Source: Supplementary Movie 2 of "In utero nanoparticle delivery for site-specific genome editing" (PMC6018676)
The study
The authors inject biodegradable polymer (PLGA) nanoparticles into fetal mice, either into a vitelline vein or into the amniotic cavity, and test where the particles go, whether delivery is safe, and whether particles carrying gene-editing molecules can treat a mouse model of β-thalassemia.

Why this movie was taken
It is part of the description of delivery through the vitelline vein. Wild-type C57BL/6 fetuses received PLGA particles about 200 nm across, loaded with the green fluorescent dye coumarin 6 (15 µl at 9 mg/ml); these particles carry dye, not editing molecules. The movie was taken 3 h after injection, in a fetus that is probably E15.5 (from the matching figure panel). It is a single fluorescence view through a stereomicroscope; green is the particle dye. The caption names an extraembryonic vein (the larger vessel) and an artery (the smaller vessel). No clock or scale bar is printed, and the frame interval is not stated.

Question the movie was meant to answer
3 h after injection, where are the fluorescent particles relative to the extraembryonic vessels, and do they move?

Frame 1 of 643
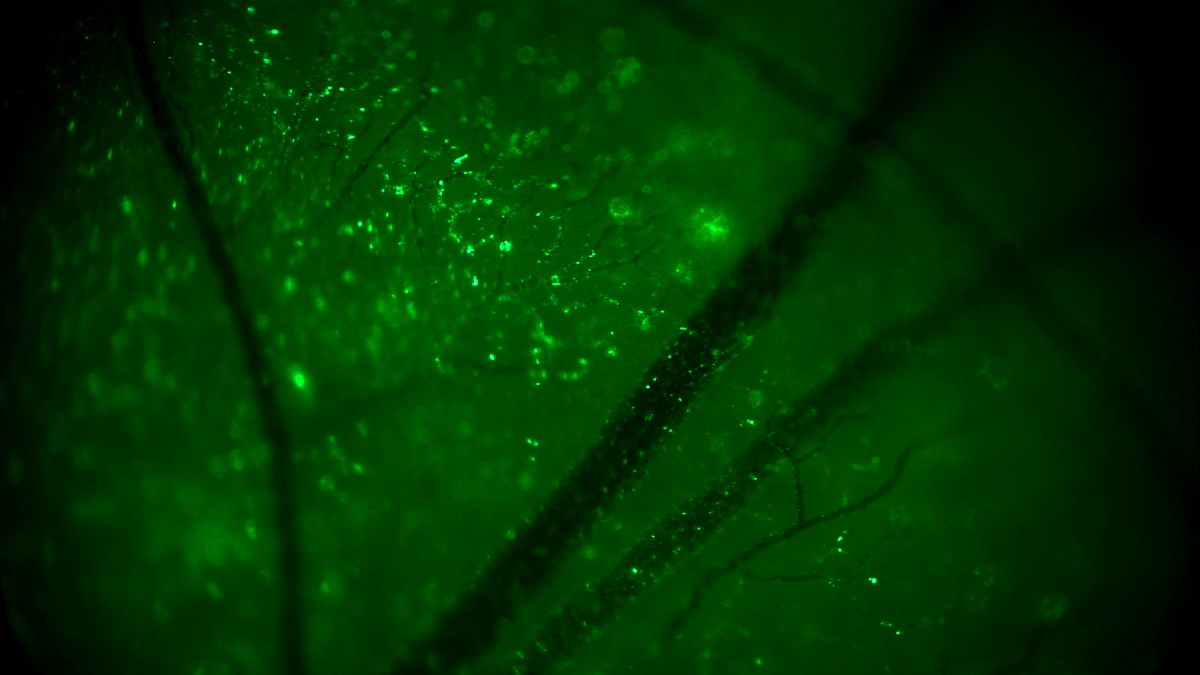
This is the circulation of the extraembryonic membranes, most likely the yolk sac, of a living mouse fetus. In this circuit a vitelline artery normally brings blood from the fetus to a fine vascular network, and a vitelline vein returns it toward the fetal liver and heart. Particles injected into a vitelline vein therefore reach the fetus first and must recirculate through the artery to return to the membrane. The movie asks whether, 3 h on, particles still travel with the blood or have been held by the vessels and tissue.

The large vessels stand out as dark bands, probably because hemoglobin in the red cells absorbs the light. The wider of the central pair is probably the named vein and its thinner neighbour the artery. Coumarin 6 puncta stud both, and many also follow the fine branches, some in bead-like rows suggesting particles held at vessel walls. Brighter clumps between vessels could be aggregates or cells that have taken up particles, perhaps endothelial cells or macrophages. A 200 nm particle is too small to resolve here, so a punctum may be one particle, several, or a loaded cell. The diffuse glow may be out-of-focus dye or tissue autofluorescence. One frame cannot separate flowing particles from attached ones.

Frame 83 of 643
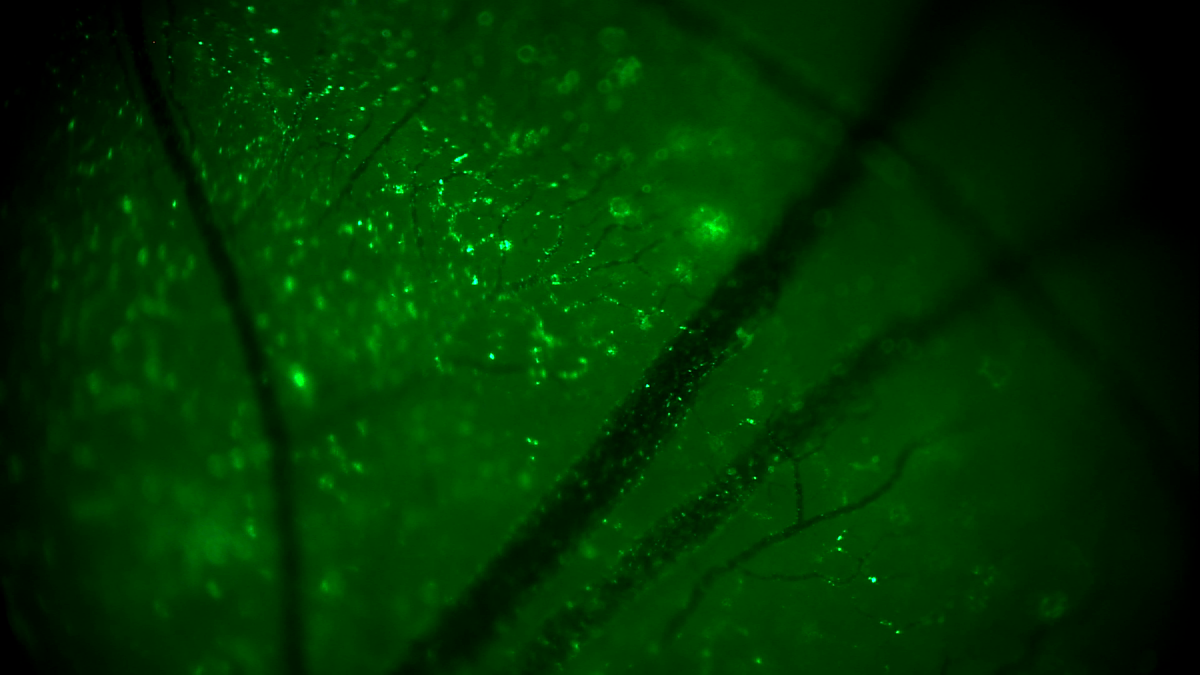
Blood still carries coumarin 6 cargo through both central vessels 3 h after injection, and the two vessels carry it in different ways. In the thinner vessel the cargo surges along the vessel, slows to a stop, drifts back and surges again. The surges smear puncta into faint lengthwise streaks at about frames 9–25 and 53–70. Sharp dots mark the stops near 35 and 79, and by frame 83 the blood is creeping backward. Such pulsed, reversing flow in a resting tissue bed fits an artery driven by the fetal heart. Each surge probably follows an ejection, and the backflow suggests that forward pressure is lost between beats.

In the wider vessel the puncta drift continuously one way, opposite to the arterial surge, as expected of a vein paired with that artery. They stay countable because they never move fast enough to smear.

The bead-like rows and clumps among the fine branches hold their places, as do a few puncta over the large vessels, so these are retained at walls, inside cells or in overlying tissue. The moving puncta could be aggregates or particle-bearing blood cells. The frame interval is unknown, so the cycle of roughly 40 frames gives no heart rate in beats per minute.

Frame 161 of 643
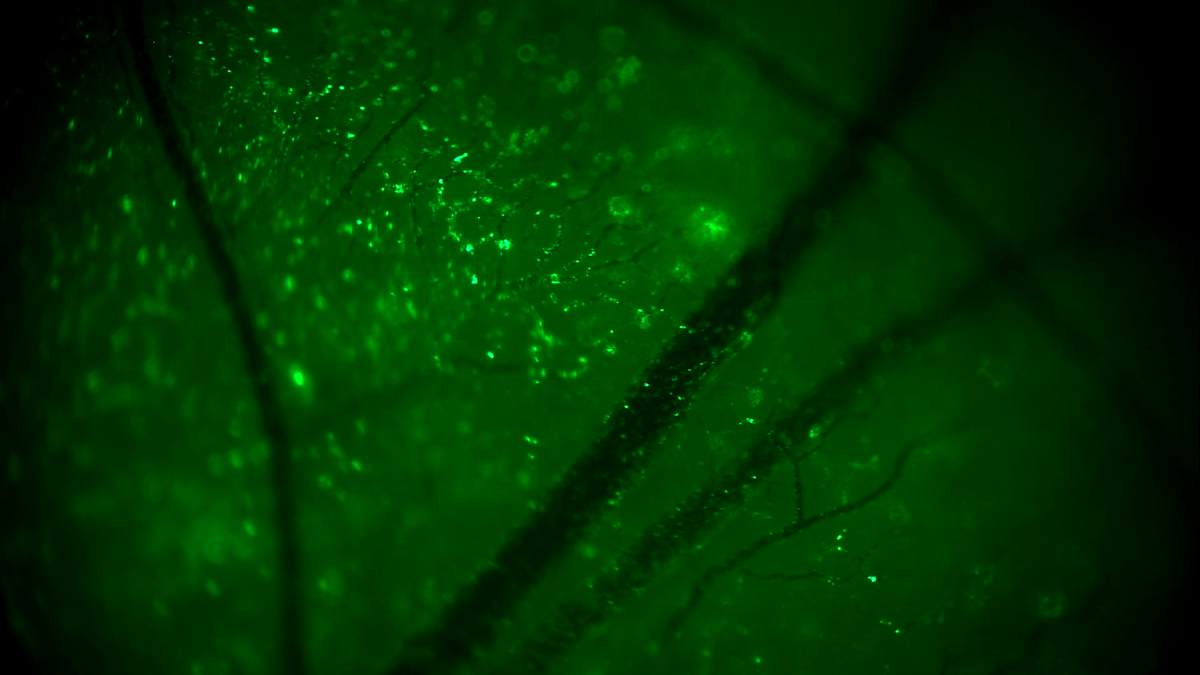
The fetal heart keeps driving the thinner vessel through the same forward-and-back cycle, which strengthens the arterial reading. Blood surges from about frame 93, smearing the puncta almost to nothing by 97. It slows to a stop with sharp dots near 117, drifts back until about 131, surges again, stops near 157 and has begun to reverse by 161. Successive stops come about 40 frames apart, so this is probably the beat spacing, though without a known frame interval it cannot become a heart rate. In other work, forward flow at the end of diastole was found in the mouse vitelline artery only at E18.5 [PMC4227466], so a loss of forward flow between beats is not surprising at this age. Outright backflow may also reflect a slowed heart.

The wider vessel's puncta keep drifting one way, quickening and slowing modestly without ever reversing, as expected of venous return. A larger bright body lies over the artery near the small side branch late in this stretch, so it was probably carried in, perhaps an aggregate or a particle-loaded cell.

The beaded rows and clumps in the membrane neither spread nor wash away. The retained pool is therefore stable over this interval, and the circulating pool shows no obvious depletion.

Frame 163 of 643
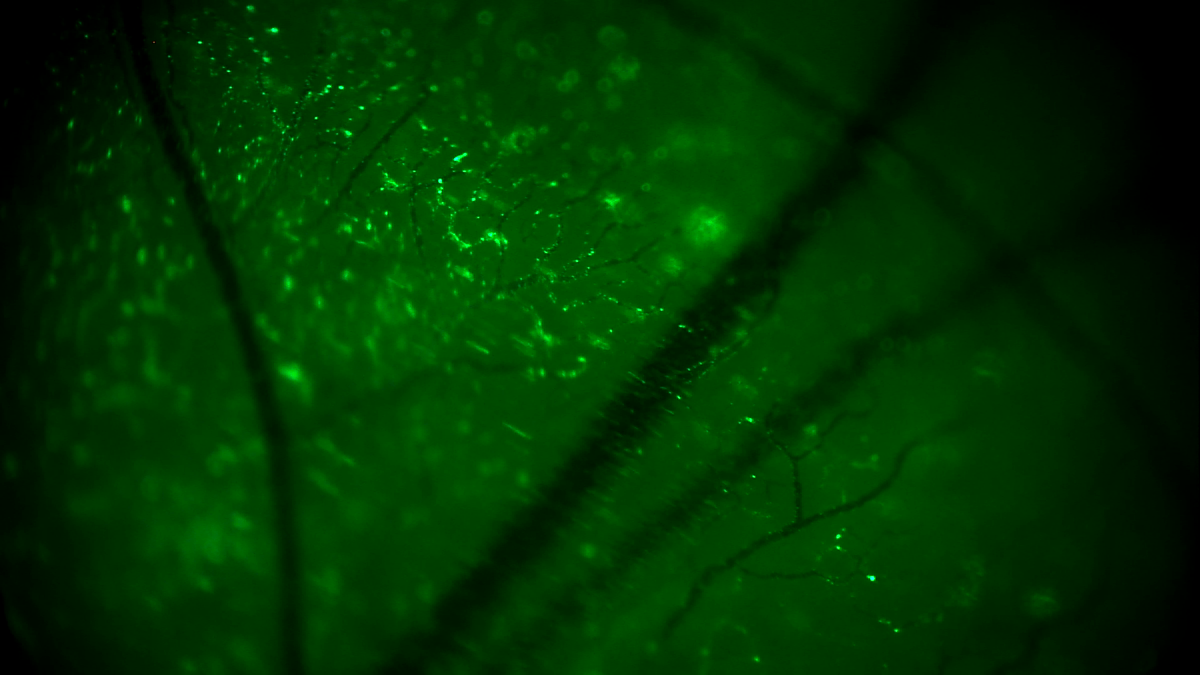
The tissue itself jerks sideways here, so this change is not particle transport in the blood. Within two frames, coumarin 6 puncta over both central vessels smear into dashes lying across the vessel axis, whereas cargo carried by flow should streak along it. Puncta in the tissue beside the wider vessel draw out in the same direction, and the vessel pair moves away from the artery side toward the densely labelled membrane, so blood and surrounding tissue are being displaced together. Maternal breathing, a fetal movement or a brief uterine contraction could do this.

The beaded fine branches stay almost still and sharp, while one nearby ring tightens into a compact spot and a bright clump swells and blurs. Different layers are therefore probably sliding past each other and shifting in depth; the sharp layer may be overlying membrane or uterine wall.

Sharp branches alone therefore cannot exclude motion of the vessels beneath them. The earlier arterial cycles still stand, because clusters in the moving bed itself held still while the arterial puncta travelled along the vessel.

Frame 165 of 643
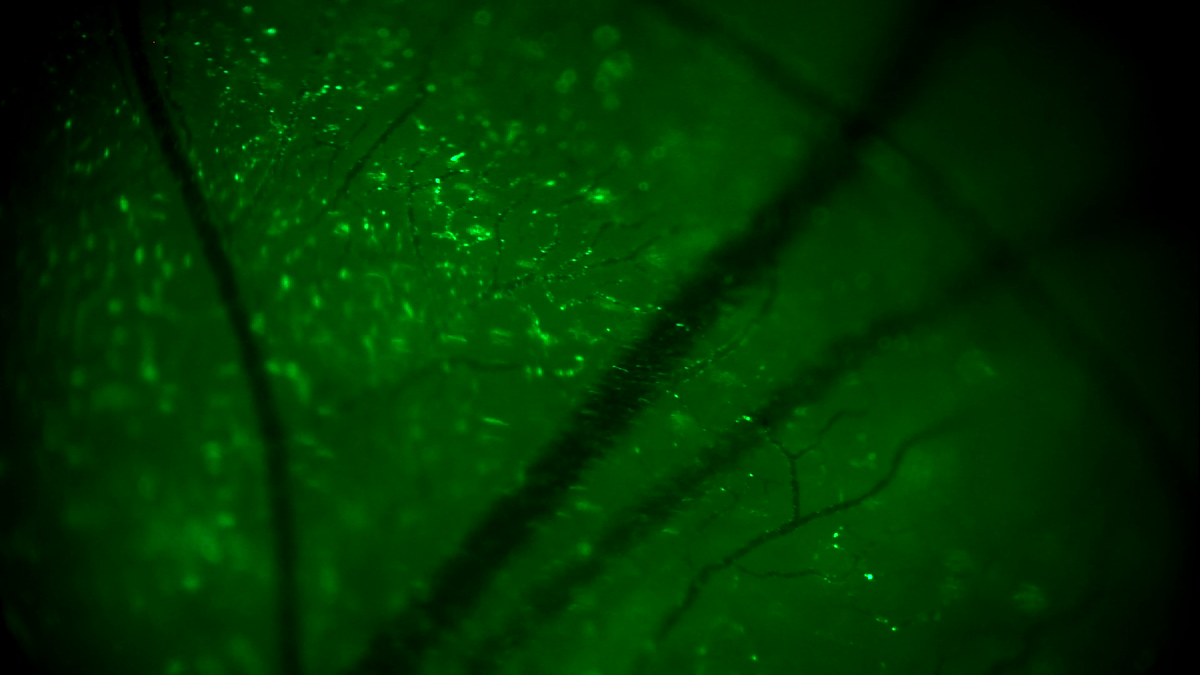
The central vessel pair and the tissue beside it keep sliding as a unit beneath a layer that stays nearly put, so this is still bulk movement. The vessels cover more ground in these two frames than in the previous two, so the push is near its fastest. The wider vessel and several loaded spots next to it shift the same way, and their coumarin 6 dashes turn to a shallower angle, suggesting a curved push. Maternal breathing, a fetal movement or a uterine contraction could still be the cause, and one displacement cannot tell them apart. The large clump beside the vessel blurs away while smaller neighbours shift, probably because it moved out of the focal plane rather than lost its particles.

The beaded fine branches barely move, even where one crosses the wider vessel. I should therefore correct my earlier reading: some of the fixed puncta over the large vessels probably belong to this separate layer, not the vessel walls. Lengthwise flow cannot be judged during the slide.

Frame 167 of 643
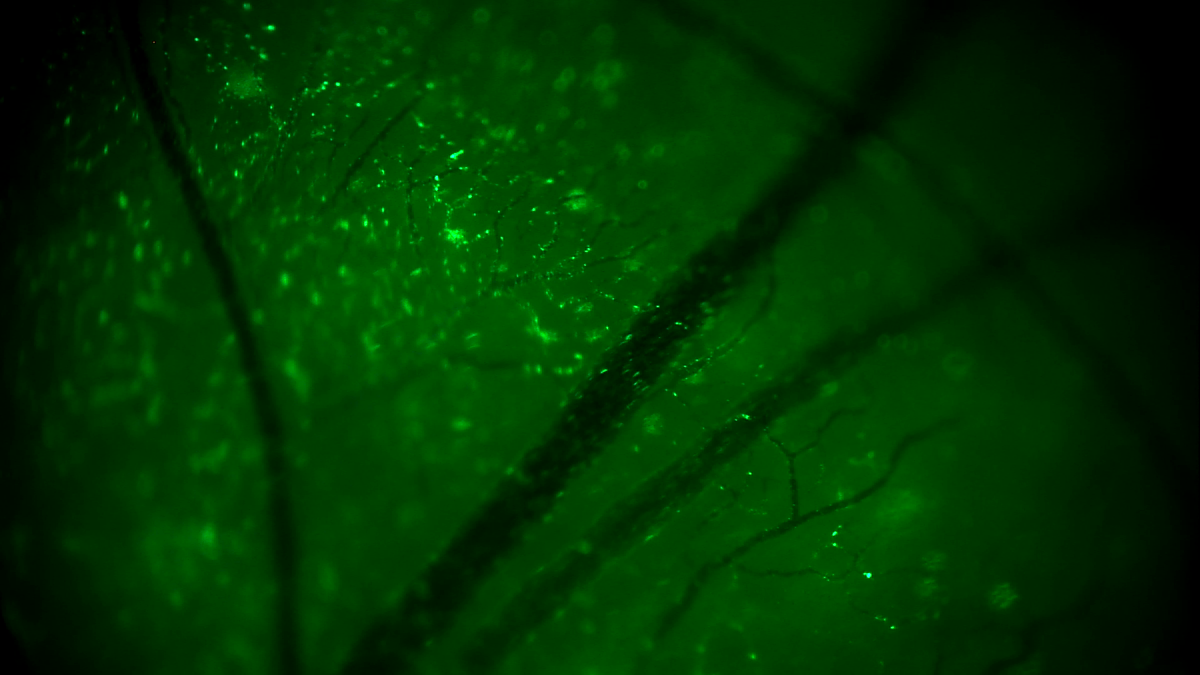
The central vessels are coming to the end of their slide, and the blood in both is becoming readable again. The vessel pair has shifted only a little further, while the loaded clusters beside it still travel farther, so the bed is probably stretching unevenly. The long dashes across the wider vessel have shortened into dots and brief dashes, and its walls have sharpened. Such slowing without an obvious rebound suggests one phase of a displacement, such as a breath, a fetal movement or a contraction, but the cause remains unproven.

Some dashes now tilt closer to the vessel axis. A loaded spot outside the vessels tilts similarly, so a change in tissue direction probably contributes, and this is not yet clean evidence of flow.

The bead-lined fine branches and a few bright spots over both vessels have moved very little throughout, strengthening the case that this signal is retained in a separate layer. Coumarin 6 puncta remain visible within both vessels, so the movement has not cleared the particles from them.

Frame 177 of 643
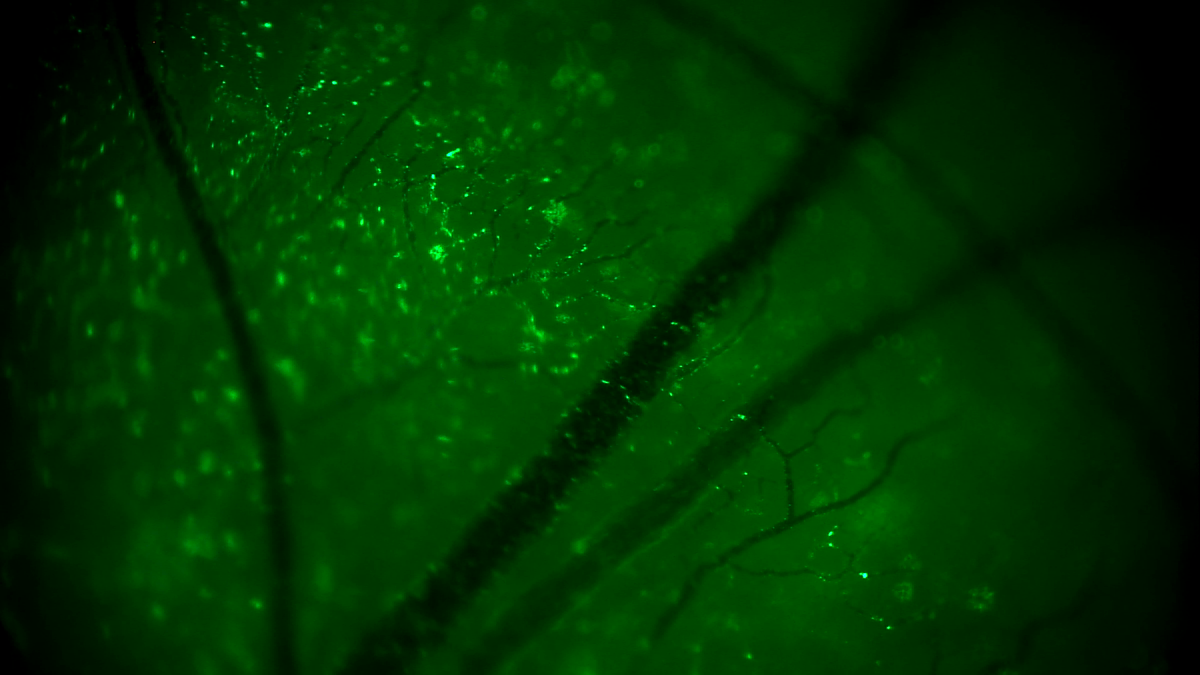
Blood flow in the wider vessel becomes readable because the vessel bed comes to rest at the far end of its excursion. Loaded coumarin 6 clumps slide a little further until about frame 172 and then hold nearly the same positions to 175. The vessels now lie about two-thirds of the wider vessel's width from where they started. Over that pause, puncta inside the wider vessel are mostly compact but change arrangement, and a bright group near its edge disappears. This fits venous blood still moving slowly, though so brief a pause is weaker evidence than the long rest before it.

By 177 the vessels are already moving back toward the artery side, and several intravascular puncta are short dashes across the vessel again. The return stroke has therefore begun. The artery's puncta fade, but pulse, sideways motion and focus cannot be separated.

One blurred clump resolves into a granular cluster as the tissue settles, supporting a focus change rather than new uptake. Its many puncta suggest retained cargo, perhaps in a group of loaded cells.

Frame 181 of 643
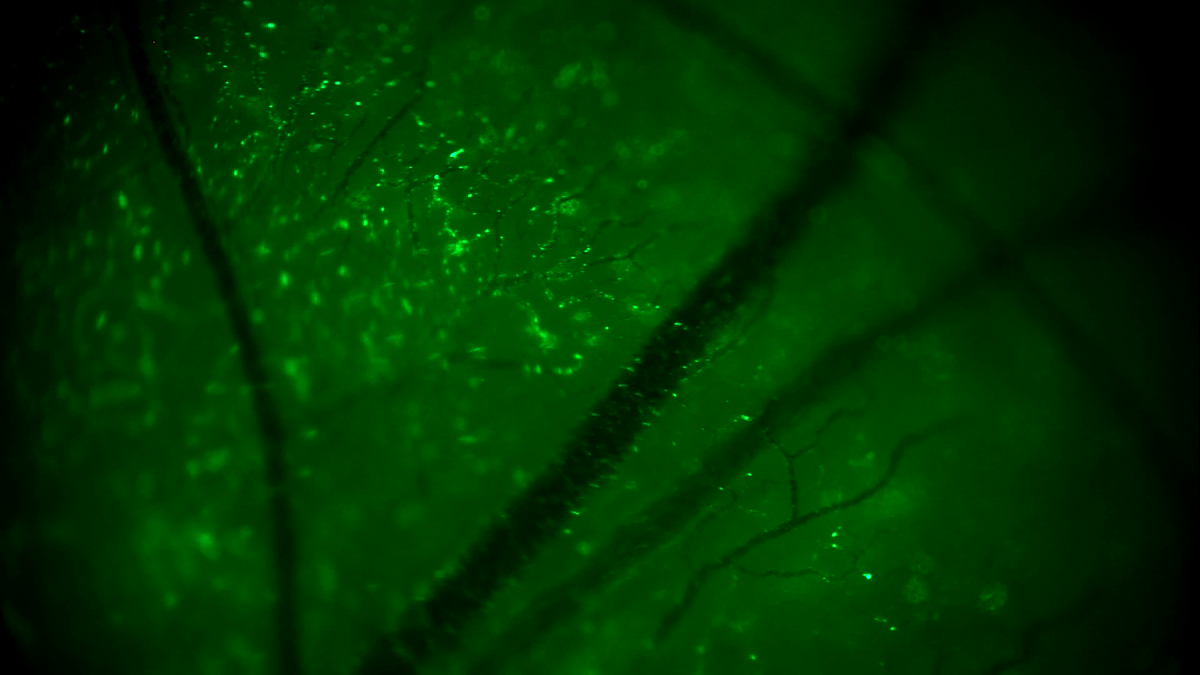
The underlying vessel bed is recoiling from its excursion, confirming the return suspected at frame 177 and interrupting the brief view of venous flow. The wider vessel moves steadily back toward the artery side, and its coumarin 6 puncta lengthen into parallel dashes across its axis. Blood and vessel are displaced together, so these dashes do not show flow. An outward push, a short hold and a return along much the same path fit a transient force followed by relaxation, as from a fetal movement, a contraction or a deep maternal breath.

The beaded branches shift only slightly, so the covering layer is probably loosely coupled to the sliding tissue rather than wholly fixed. Bright spots over the wider vessel keep pace with those branches, supporting their place in the upper layer. The granular cluster dims and softens as it moves, probably from tilting or leaving focus. Retained particles show no clear redistribution, and the wider vessel still carries signal.

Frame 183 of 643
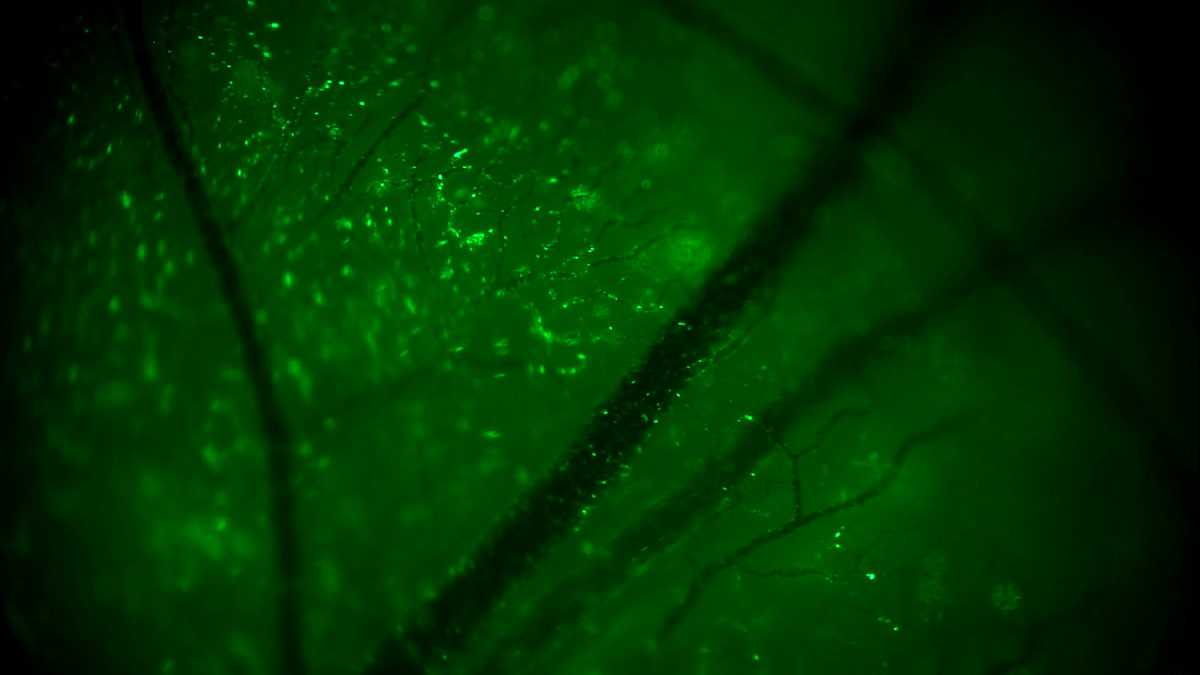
The vessel bed is still recoiling toward its starting place while blood in the wider vessel becomes readable again. Its coumarin 6 dashes have mostly shortened into compact puncta, although some near the edge remain elongated. Loaded spots beside the vessel are still stretched along the path of return and have farther to go than the vessels, so the bed is relaxing unevenly. Blood flow cannot be separated from tissue movement across two frames.

The returning layer also changes depth. Granular clusters on both sides of the vessel pair resolve into separate puncta, and a large diffuse glow reappears beside the wider vessel. This is probably the large clump that blurred away as the outward push began, now swinging back toward its old place and into focus. Its return argues that its particles were retained throughout rather than newly taken up.

The beaded branches drift slightly and keep their pattern, so their retained particles stay put.

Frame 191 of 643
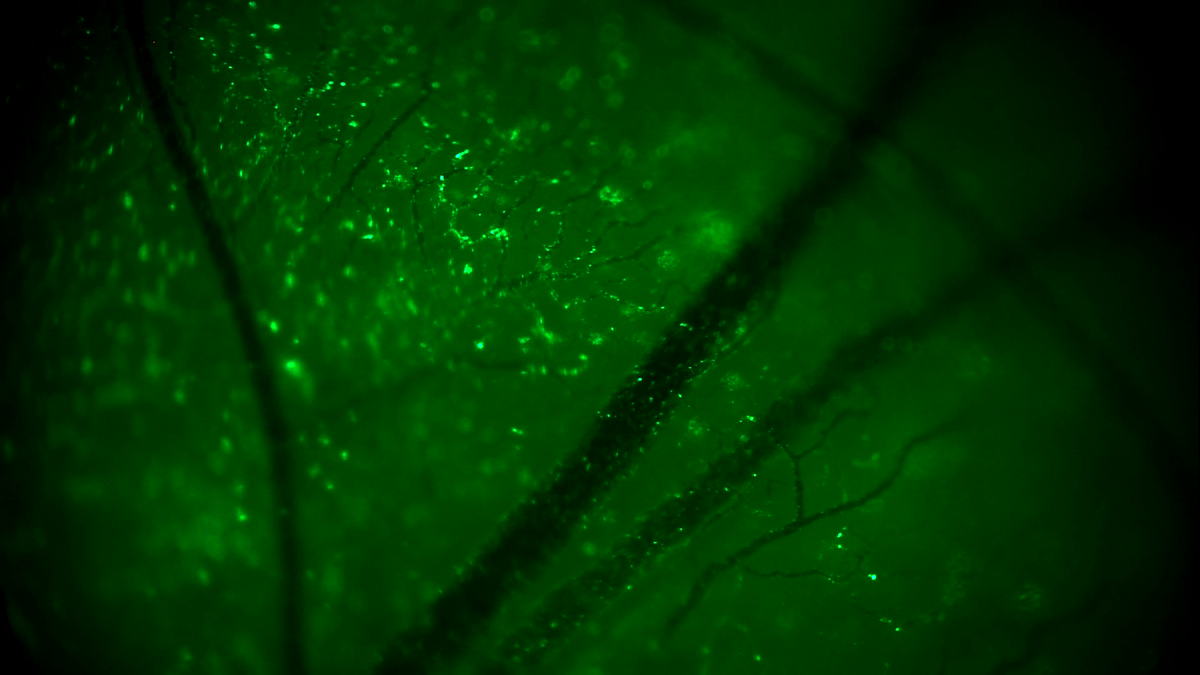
The underlying vessel bed is finishing its recoil. Loaded clusters beside the wider vessel travel farthest early and then move the same way in smaller steps, approaching the places they held before the push. As they settle, granular clusters beside the wider vessel and between the two vessels come back into focus near their earlier sites, stretched spots become points, and another cluster farther out fades. Such mixed changes fit a tilting layer moving through focus, not new uptake, and they show that the retained particles rode out the excursion. The bed lay still for about 160 frames before this single push and return, which favours an occasional fetal movement or contraction over regular maternal breathing, without proving it.

The artery's puncta also resolve into many small dots, so it still holds coumarin 6 signal, though settling tissue and slower flow cannot be separated here.

Several of the brightest puncta over the wider vessel stay in register with the beaded branches throughout, while nearby clusters slide. They therefore probably belong to the covering layer, so my frame 183 note gave compact puncta too much weight as readable blood. Fainter dots among them do rearrange and remain better candidates for circulating cargo, but their movement is mixed with the tissue's.

